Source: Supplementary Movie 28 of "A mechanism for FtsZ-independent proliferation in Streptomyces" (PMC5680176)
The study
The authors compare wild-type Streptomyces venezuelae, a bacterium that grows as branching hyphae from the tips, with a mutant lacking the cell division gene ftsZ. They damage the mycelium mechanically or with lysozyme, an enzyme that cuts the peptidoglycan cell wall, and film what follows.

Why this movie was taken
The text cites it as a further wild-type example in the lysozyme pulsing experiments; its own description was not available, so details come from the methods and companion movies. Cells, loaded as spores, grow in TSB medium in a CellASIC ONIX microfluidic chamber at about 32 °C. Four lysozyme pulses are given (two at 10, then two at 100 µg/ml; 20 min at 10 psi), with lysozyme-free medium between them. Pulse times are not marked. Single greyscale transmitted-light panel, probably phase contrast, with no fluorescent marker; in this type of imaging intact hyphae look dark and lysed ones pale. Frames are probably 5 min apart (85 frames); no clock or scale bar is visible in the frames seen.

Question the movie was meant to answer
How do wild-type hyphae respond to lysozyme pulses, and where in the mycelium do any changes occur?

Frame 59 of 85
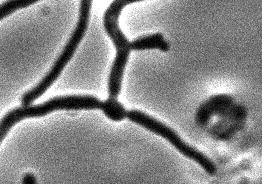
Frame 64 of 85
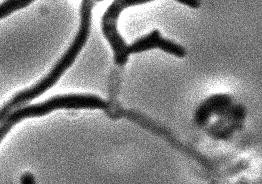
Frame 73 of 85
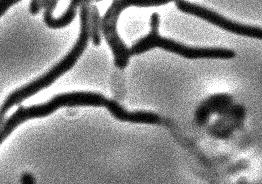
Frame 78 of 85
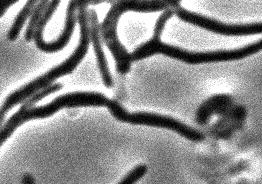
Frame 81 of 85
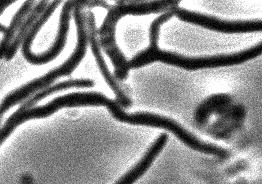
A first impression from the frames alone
The survivor may regrow inside the dead wall, as a hypha within a hypha. Seen: from about frame 68 dark cytoplasm occupies the spore and then the proximal ghost. No empty tube remains beside it, and the pale ghost always begins exactly at the dark tip. By eye, dark length plus remaining ghost length stays near the original tube length in frames 65, 73 and 75, while the ghost's far end stays almost fixed. The ghost bends with the tip as if it were a flaccid sleeve, and is lost by frame 77. Inference: a tip pushing the ghost aside from outside should leave an empty tube visible beside it, so growth within the old wall is favoured more strongly than the earlier notes allowed, followed by breakout or detachment. The new tip also took the exit nearly in line with its own axis and not the older hypha's neck. Intrahyphal growth is known in fungi; a two-walled segment would be notable here. A ghost hidden under or over the new hypha in projection remains possible.

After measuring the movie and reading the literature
Surviving Streptomyces cells regrow along dead hyphal tubes
In three filmed cases, a living Streptomyces filament regrew along the axis of a neighbouring stretch killed by lysozyme, probably inside the old wall, although these images cannot show two walls.

When lysozyme kills one compartment of a wild-type Streptomyces hypha, the neighbour often survives. Does it then grow beside the dead tube or inside it? The decisive test, seeing two concentric walls, cannot be made in these phase-contrast movies. What can be tested is whether a separate empty tube is left behind.

In Movie 28 the spore and third germ tube go pale at frames 63-64. Dark contents advance from the second hypha through the spore position and along the pale tube. Dark length rises from 8 to 82 px over frames 65-75 as the ghost falls from 107 to 39 px; the total rises by about 5%. The script fixed the far end, but by eye it stays beside the same debris until frame 75. When the hypha leaves the original line, the still-pale tube ahead is drawn up 7-10 px with it, and no second trough remains. Front speed, about 9.4 px per frame after a slower start near 6, is close to that of the original germ tube (about 10) and of the hypha once the ghost is lost (about 9).

In Movie 29 a lysed segment between living parts fills from one side along its axis, from frame 81 to 89. It then bows about 18 px, leaving no empty tube on the straight track, while the dead side branch stays joined. It springs back at frame 97. In Movie 27 a pale gap closes similarly by frame 136. The front is coaxial in 3 of 3 events; the separation test passed in the 2 where it was made. One control hypha crossing another ghost leaves it visible beside it.

Against a general rule, at least two survivors next to ghosts, in Movies 28 and 29, did not enter them, and sampled frames of Movies 30 and 31 show no case. Width does not help: regrown segments are no thinner than the ghost.

I put growth inside the old wall at about 75%. A tightly adherent tube, or reuse of the old wall by advancing cytoplasm, remains possible.

The paper marks regrowth at the Movie 27 site in Fig. 3b but does not place it inside the dead wall. Intrahyphal hyphae are shown by electron microscopy in a fungus, and regrowth from live segments of partly dead hyphae is described in Streptomyces. What is left as new is the time-lapse case in a bacterium.

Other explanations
1. New hypha outside the old tube but stuck along it and superimposed (about 15%). For: one projection; widths the same; a closely adherent tube would be hidden. Against: coaxial in 3 of 3 events, and no separation on deflection (main movie) or bowing (Movie 29).
2. Repopulation: living membrane and cytoplasm advance and reuse the old wall, no second wall (about 7%). For: same width, slower start, phase contrast cannot show walls. Against: steady front at normal tip speed, and no step in speed when the ghost is lost.
3. Tip pushes a detached ghost ahead (about 1%). Against: the ghost shortens, looks taut, and its far end holds by eye until f75.
4. Drift, halo or compression artefact (about 1%). Against: drift about 1 px. The halo could in principle mask a faint tube; the side-branch ghost stays visible close to the dark hypha in Movie 29, but its contrast there was not measured.
5. Local dissolution of the ghost at the tip (about 1%). Against: other ghosts persist in the same movies; it does not explain the ghost being drawn with the hypha.

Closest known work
Nearest opened, by process: PMC5567307 (passages): intrahyphal hyphae, "cell-within-a-cell", by electron microscopy in a fungal wall-integrity mutant (Cryphonectria CpSlt2). Same: hypha within hypha linked to a wall defect, with the two-cell structure actually shown. Differs: fungus, fixed material.
Nearest by organism: PMC5680176 (opened; source): same movies, lysis confined by cross-walls, regrowth arrow in Fig. 3b; no hypha-in-hypha claim. PMC1249576 (opened, passages): in Streptomyces antibioticus, new mycelium extends from live segments of partly dead hyphae. Differs: endogenous death, stained sections, no claim in the passages read of growth through the dead tube.
Search openings only, not opened: PMC5519613 and PMC7138781 (fungal compartments after cutting a neighbour); PMC10117723 (regrowth into phage lysis zones, colony scale).
Left as new: time-lapse evidence in a bacterium, 3 events, of regrowth along and probably inside a lysed hypha. Older actinomycete ultrastructure papers are poorly covered by this collection, so absence is weak evidence.

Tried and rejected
Geodesic tip tracking failed on every frame and was replaced by a simpler tracker, itself wrong at f77 and f83-84. Fixed-threshold dark/ghost splitting failed at f74 and, except as display, before lysis; after f76 the path end is meaningless. Path tracing in Movie 29 took a poor route with a mislocated end, and thresholds read false ghost after f91, so its lengths are not used; the axis front is. Width was tried as a test of fit inside the sleeve and does not discriminate. Movie 8 was opened for membrane-stained ghosts but gave no isolated case.

